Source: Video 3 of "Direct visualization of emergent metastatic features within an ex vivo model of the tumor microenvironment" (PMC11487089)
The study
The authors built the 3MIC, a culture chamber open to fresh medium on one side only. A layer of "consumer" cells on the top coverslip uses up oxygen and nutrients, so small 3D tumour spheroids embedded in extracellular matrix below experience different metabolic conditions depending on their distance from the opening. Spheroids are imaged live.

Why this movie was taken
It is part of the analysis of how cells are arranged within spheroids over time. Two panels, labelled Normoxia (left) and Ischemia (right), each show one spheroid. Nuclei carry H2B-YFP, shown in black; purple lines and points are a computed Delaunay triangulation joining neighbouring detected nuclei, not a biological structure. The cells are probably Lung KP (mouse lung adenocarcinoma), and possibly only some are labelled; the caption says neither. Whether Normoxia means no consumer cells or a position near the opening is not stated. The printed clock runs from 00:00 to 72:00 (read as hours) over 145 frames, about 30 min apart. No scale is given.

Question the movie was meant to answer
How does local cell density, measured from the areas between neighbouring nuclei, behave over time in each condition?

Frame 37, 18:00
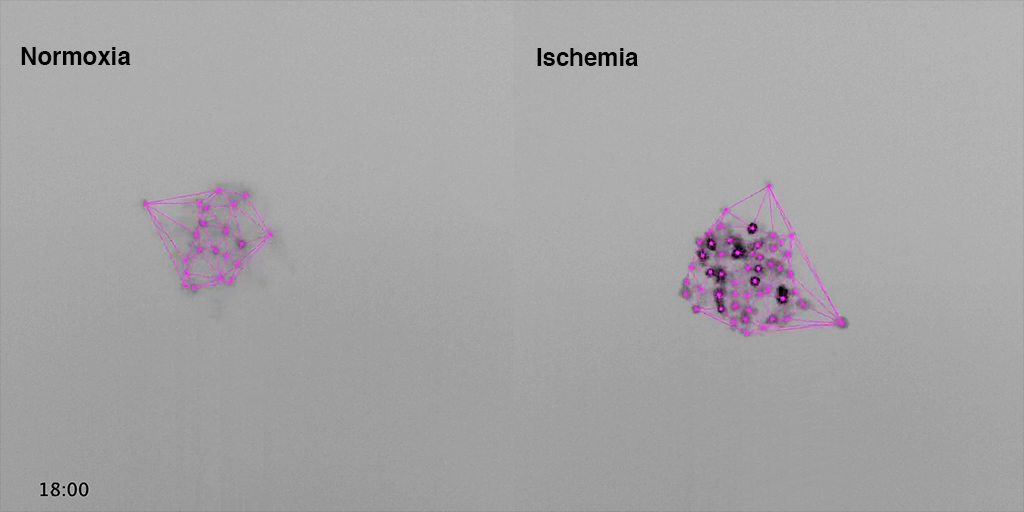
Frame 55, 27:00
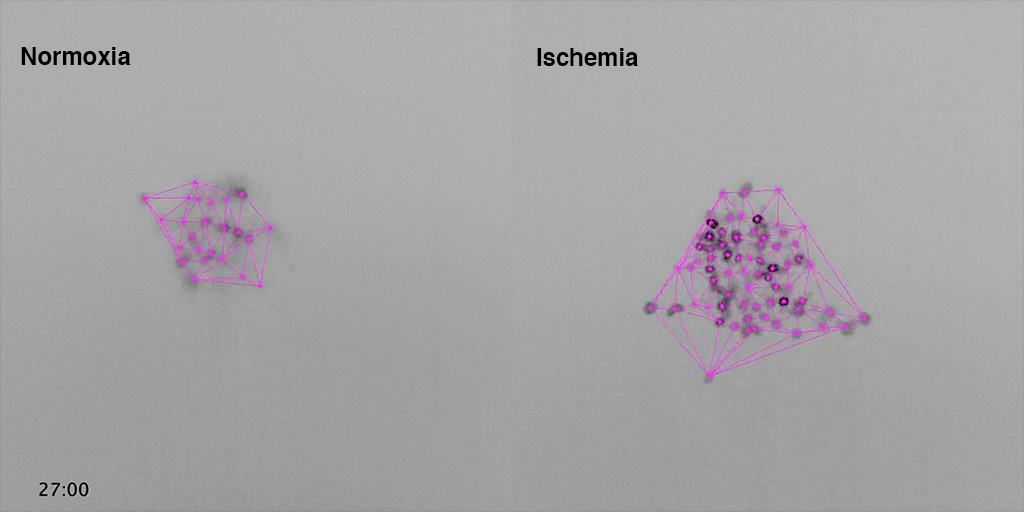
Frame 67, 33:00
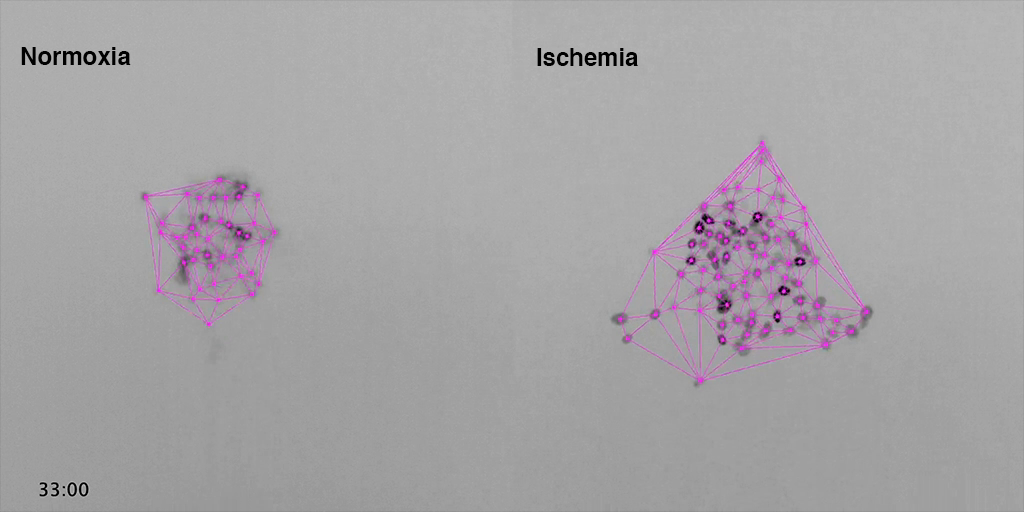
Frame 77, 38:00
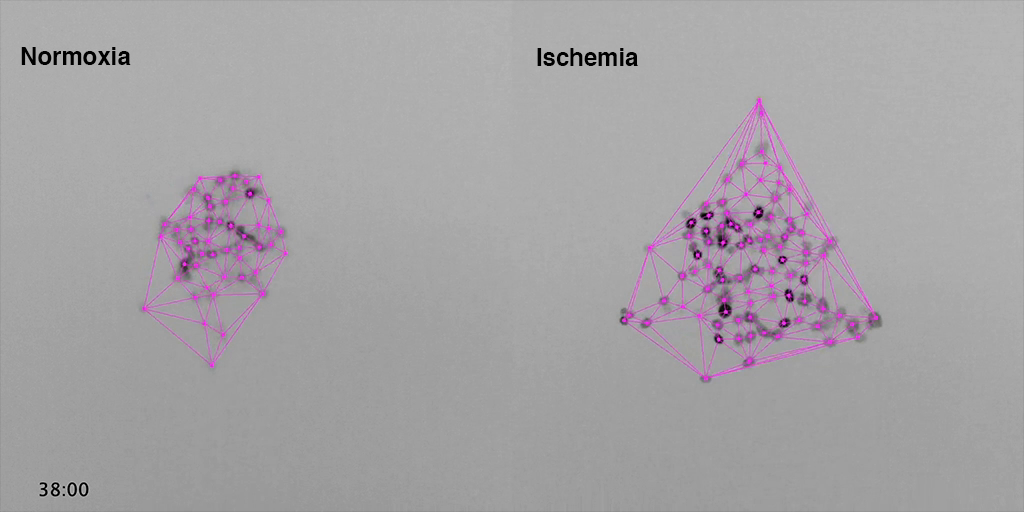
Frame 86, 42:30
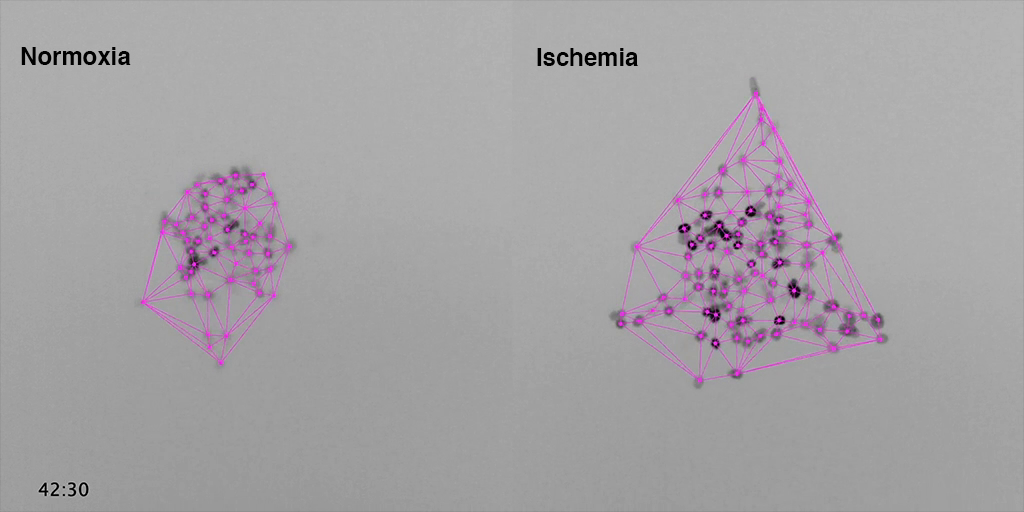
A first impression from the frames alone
An apparently resident cell waits for well over a day, moves into the file zone as the followers retreat, then stops again. Seen: a strongly labelled nucleus occupies almost the same place near this border from about 14:00 to 53:00, drifting only a few nuclear diameters. It, or a similarly bright one, then shifts about four to five diameters outward between 53:00 and 57:30 and stays within about two diameters to 72:00. Its move overlaps the retreat of the two followers (mostly 53:00-54:30). Inference: cells may switch between long residence and short motile bouts, and the exchange of places suggests that vacated track, relieved crowding or contact with returning cells triggers entry. Coincidence is possible, and identity rests on brightness and position.

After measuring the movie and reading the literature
A resting tumour cell suddenly moves, then rests
One brightly labelled cell at the edge of an oxygen-starved tumour spheroid crept for about 40 hours, moved outward by about five nuclear widths in three hours and slowed again; a second cell did much the same without a comparable retreat beside it, so the idea that returning neighbours triggered the move rests on one of two events and is not supported.

What caused the burst is untested: these movies show flat images of nuclei, and the tests that would decide (3D tracks, membrane label, many files) cannot be run. The general test of the proposed trigger came out null.

The movement itself is real. A strongly labelled nucleus at the top edge of the ischemic spheroid crept about three nuclear diameters between 14:00 and 54:00. Between 54:00 and 57:30 it moved 52 px, about five diameters, then returned to its former pace of 2.3 px per frame. Frame-by-frame views show one black nucleus leaving its site with none left behind, and no similarly bright nucleus was within 18 px at the large steps. The panel did not drift, though four of eight neighbours shifted 6-13 px outward too. Identity is weaker in the crowded early wait. Two details change: the move begins at 54:00-54:30, and it ends beside the broad base of the file, not inside the narrow file.

The trigger is weaker. A dim file nucleus came back about 74 px between 51:30 and 54:30, so its return ended as the bright cell set off. They passed at 17 px, but were 56 px apart just before onset. Contact between cell bodies cannot be judged.

Against the trigger, a second bright nucleus at the lower left waited about 10 h, moved about 45 px in 1.5 h and slowed, with only a small 8 px inward shift of one neighbour. So a retreat preceded 1 of 2 bursts. Across ischemic tracks, outward moves followed nearby inward moves in 19 of 51 cases, against 18.9 in shuffled data. Implanted coupling was usually but not always detected, so weak or file-only coupling remains possible.

I favour stop-and-go motion of individual cells at a loosening edge, for these 2 nuclei in one spheroid, as inference. Such large bursts are rare: 0.04% of 3 h displacements reached 50 px. There was no clean repeat in V2 or V4, and V1 lacks nuclear label.

The source paper reports cells that stay and cells that run, but I found no description of one cell switching or of exchange in a file. Two-way movement and leader replacement in strands are known (PMC11348062). What remains new is one timed coincidence, an attractive but unsupported trigger.

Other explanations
1. Retreat, freed track or contact triggers entry: about 8%. For: timing in 1 of 2 bursts (retreat 51:30-54:30, burst from 54:00-54:30). Against: 56 px apart just before onset; no comparable retreat at the second burst; null shuffle test. Contact of cell bodies cannot be seen, so it is not excluded.
2. Release of crowding or tension in the loosening edge: about 15%, and hard to separate from the favoured reading. For: some neighbours moved outward with it. Against: the move was several times larger than most neighbours'. Untested, no cell outlines.
3. Cell-cycle timing of migration (PMC11348062 reports forward motion in G2): a few per cent, untested, no cycle reporter in this movie. No division of this nucleus was noticed in the frames viewed.
4. Identity switch at the burst: under 3%. Higher in the early wait.
5. Drift, focus or splice: under 2% for drift. Motion in depth cannot be measured.

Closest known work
Nearest opened: PMC11348062 (passages). Same: cells in 3D invading strands move toward and away from the tip; G2 cells tend forward, G1/S cells move either way; it recalls work in which G0/G1 leaders moved backward on entering S phase and depleted leaders were replaced. Differs: MDA-MB-231 and organoids in collagen, no ischemia, and no wait-burst-wait cell timed against a retreat in the passages read. What is left as new is one timed coincidence of a retreat with an outward burst, not a demonstrated mechanism.
PMC11487089 (source; opened, passages): same movie, heterogeneity between cells, no stop-go within a cell found.
PMC11665421 (opened, passages): spheroid unjamming; no single-cell intermittency in the passages read.
PMC8564056 and PMC6392322: abstract openings only; phases in invading spheroids, and superdiffusive fibroblast motility with run-and-tumble proposals.
That migration is often intermittent is established knowledge.

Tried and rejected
First background subtraction gave spurious detections and a false zero drift; replaced. The gated linker lost the bright cell at its burst and so under-counted bursts; permissive linkers followed. The kymograph was too crowded to read. Magenta overlay contaminates dim-nucleus brightness, so darkness was re-measured from the brightest channel. Automatic wait-burst hits: ischemic 6 of 189, 9 of 138 and 3 of 152 long track pieces under three settings; normoxic 1 of 94, 1 of 65 and 0 of 98. Track pieces are not cells. Only two nuclei were checked by eye; the rest may be swaps, so no claim is made that bursts are ischemia-specific. V2: 0 of 41 ischemic and 0 of 74 well-nurtured track pieces; the same code finds the known case in V3, though V2 differs in contrast and has fewer observed hours. V4: one tracked cell appeared to rest and then move left in about frames 180-210, but the spheroid edge moved 18 px left over the same frames, so it is not a clean repeat. A second shuffle test limited to files was not run: one file is too few.

